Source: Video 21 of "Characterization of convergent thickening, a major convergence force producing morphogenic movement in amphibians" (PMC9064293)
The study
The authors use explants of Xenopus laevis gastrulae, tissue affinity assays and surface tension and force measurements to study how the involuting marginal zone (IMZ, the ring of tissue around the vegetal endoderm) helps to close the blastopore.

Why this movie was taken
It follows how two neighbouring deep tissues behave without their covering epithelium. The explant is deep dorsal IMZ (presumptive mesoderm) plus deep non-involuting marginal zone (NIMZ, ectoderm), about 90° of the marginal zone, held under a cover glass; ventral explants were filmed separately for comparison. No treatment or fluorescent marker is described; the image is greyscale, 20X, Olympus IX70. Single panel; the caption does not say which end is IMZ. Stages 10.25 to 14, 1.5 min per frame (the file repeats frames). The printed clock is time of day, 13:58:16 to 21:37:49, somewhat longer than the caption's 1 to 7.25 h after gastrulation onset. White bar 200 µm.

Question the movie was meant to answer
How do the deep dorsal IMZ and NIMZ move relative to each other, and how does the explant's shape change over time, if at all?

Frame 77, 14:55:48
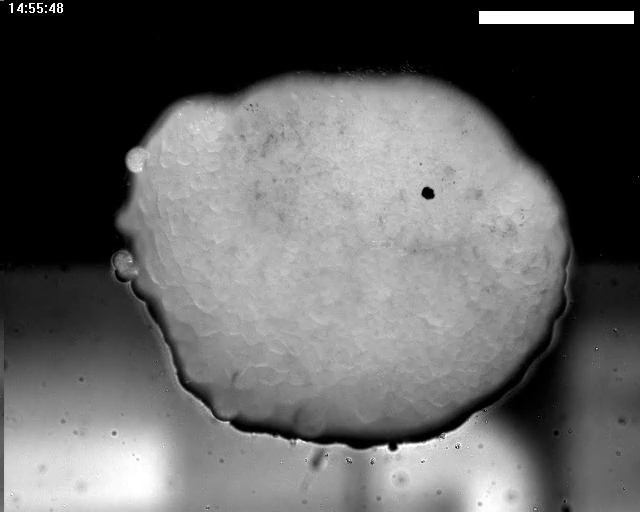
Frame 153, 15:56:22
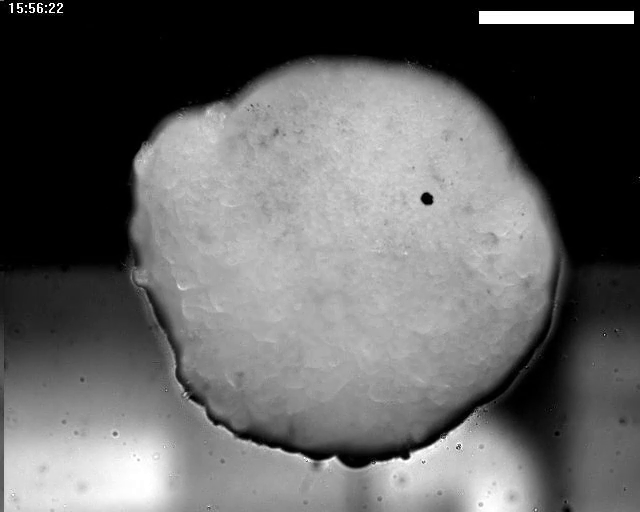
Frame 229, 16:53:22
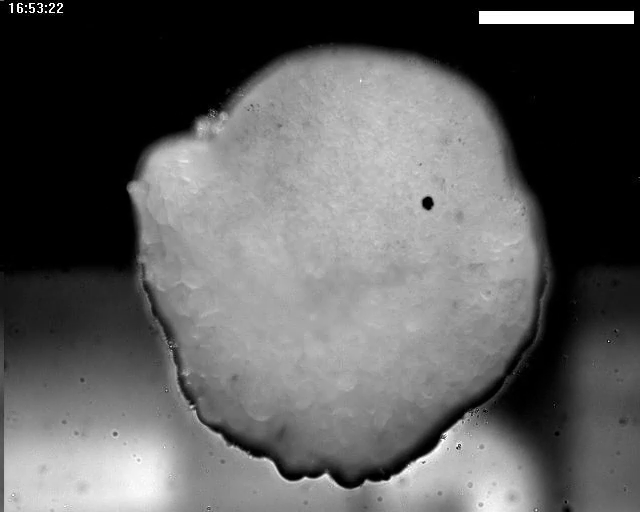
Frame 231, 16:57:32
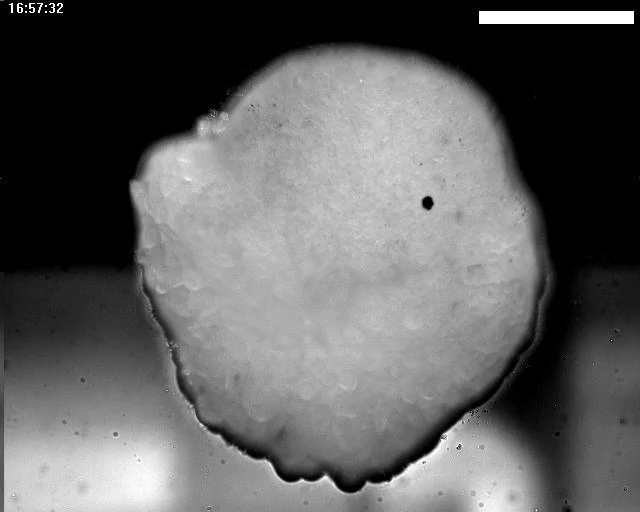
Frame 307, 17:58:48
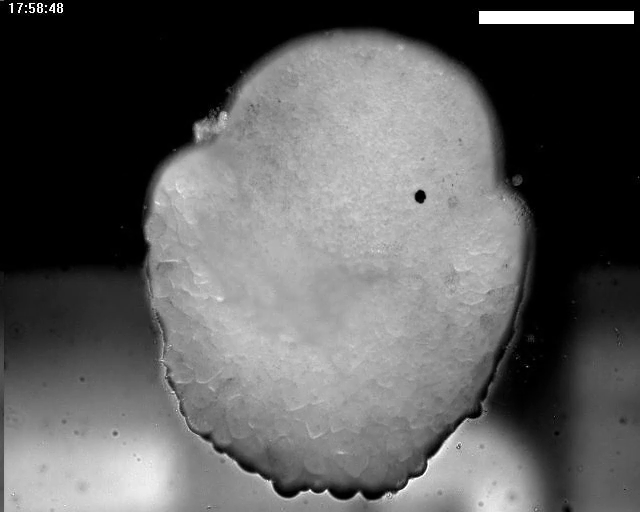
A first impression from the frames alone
Lobe surface reverses about two hours after the flanks do. Seen: the coarse shoulders turn back near 15:00, but the spot on the lobe does not. It drifts toward the coarse tissue until about 15:18, then nearly stalls or creeps the same way until about 17:09. Only between about 17:10 and 17:35 does it start moving toward the lobe's tip, faster after about 18:00. The explant is already narrowing and lengthening during the stall. The notes treat the stage 10.5 reversal as one switch; this suggests two. Known: dorsal neural tissue begins to converge and extend after the mesoderm. Inference: the second switch could mark the start of extension in the NIMZ or the border band, or the moment when pull from the coarse end no longer outweighs it.

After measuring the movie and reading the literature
Most of the lobe turns before the spot
A dark speck on one side of an ectoderm lobe turns back about two hours after the neighbouring mesoderm, but in this one explant the middle of the lobe was already moving the new way by then, and what happens late is a general speed-up of the lobe surface, whose cause is untested.

One naked dorsal explant was available, so nothing here is replicated and no cause was tested. When its epithelium is absent, the mesoderm first creeps up around the ectoderm, then backs off and the whole piece lengthens; the authors date this reversal to 15:00. The first reader saw that a dark spot on the ectodermal lobe did not turn until after 17:00 and proposed a second switch.

The spot's path is real. It moves toward the mesoderm until about 15:12, stalls, creeps on, and turns at about 17:16. The background hardly moves, and nearby specks travel with the spot. The mesodermal shoulder reverses near 15:00.

The spot does not speak for the lobe. Between 15:12 and 17:06, 61 of 66 checked landmarks in the centre of the lobe moved tipward, against 2 of 28 on the spot's side. The lobe's tip turns at 14:58. The reader's own refuting condition is therefore met for the reversal: its two-hour delay belongs mainly to one side of the lobe, where motion is close to zero.

A second change does exist, and it went against my first reading. At about 17:10-17:30 the lobe surface moves tipward faster in 106 of 123 landmarks, and 12 of 15 tracked rows change speed then. Where tissue was almost still, this looks like a reversal; elsewhere it is a speed-up. The tip's outline barely changes speed.

Strain dates the start of lengthening to about 15:13, in both the lobe base and the vegetal mesoderm. So 17:10 is not when the lobe begins to extend, though lobe-base stretch does rise afterwards. The border band begins narrowing quickly at about 16:22, later than the vegetal mesoderm. I infer that this is the known spread of convergent extension toward the border, which the paper draws and describes, along with neural extension starting between Stages 10.5 and 12+.

Several causes of the speed-up stay open: that spread, neural extension, release of contact with the cover glass, or handling. Filming paused at 16:53-16:57 and focus changed. The ventral explant also changes velocity at 17.4-17.9 h on its left side, in the opposite direction, and its tip never rises.

The one figure of this explant has no still within the stall and does not discuss the spot. Verdict: a true track of one marker, over-generalised as a late reversal, with a modest lobe-wide speed-up behind it.

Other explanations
1. NIMZ or neural extension begins at about 17:10 (reader). For: lobe-base stretch rises to 20-31 %/h; fixed-band template matching shows mid-lobe stretch of 18-19 %/h after 17.15 h; the paper allows neural CE over St 10.5-12+. Against: lobe-base stretch begins at 15.2 h; mid-lobe stretch was already 13-14 %/h; spot-to-tip distance stops growing; tracked mid-lobe tissue shows little stretch after 16.7 h. About 20%.

2. Change of balance of pull between coarse end and lobe. For: the spot lies at a velocity divide. Against: the tip and centre already move tipward during the stall; force not measured. About 15%.

3. Contact with the cover glass, or end of lobe rounding: surface texture lags the outline, then catches up. For: the tip speed hardly changes while the surface speeds up. Against: no direct evidence of contact. About 20%.

4. Handling or refocus at the 16:53-16:57 clock gap, when sharpness changes. For: the ventral movie shows a velocity change at 17.4-17.9 h and was filmed at matching clock times. Against: the ventral change has the opposite sign, the dorsal one comes 15-25 min after the gap, and background does not shift. About 10%.

5. Spot slipping on its own: neighbours move with it; under 5%.

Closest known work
PMC9064293 (opened in passages, source, nearest): same explant; reports one reversal at 15:00, progressive CE toward the border, neural CE at St 10.5-12+. It gives no local tracks.
PMC5896886 (opened in passages): giant sandwich explants; posterior progression of MIB/CE, posterior neural CE. Differs: epithelium present, force measured.
PMC8553573 (opened in passages): dorsal explants, head mesoderm and notochord; no NIMZ.
PMC9340557 (abstract only): later neural CE.
Shih & Keller 1992 and Elul et al. 1997 are known here only as cited.
Left as new: the lobe-wide speed-up at about 17:15 and the centre-to-right lag, in one explant.

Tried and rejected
First draft said a single switch with a purely positional lag; narrowed after a check found the lobe-wide speed-up. Stage drift rejected. File duplicates removed: 302 unique frames. The tip measure clipped at y=30 was redone. Dense flow agreed with the spot track within 0.4 px at 10 times and was cross-checked by template matching. In a check only 24 of 42 landmarks passed the backward check. Hinge exceptions: centre rows y 150 and 210 and left row y 210 do not turn at 17.1-17.6 h. The 290-350 coarse band is noisy. Mid-lobe strain differs between material flow bands (near 3 %/h) and fixed template bands (18 %/h) after 17.15 h, unresolved. Many fits were made. The ventral output of a check was cut short, so only its left rows were read. The focus metric in that call was not seen.

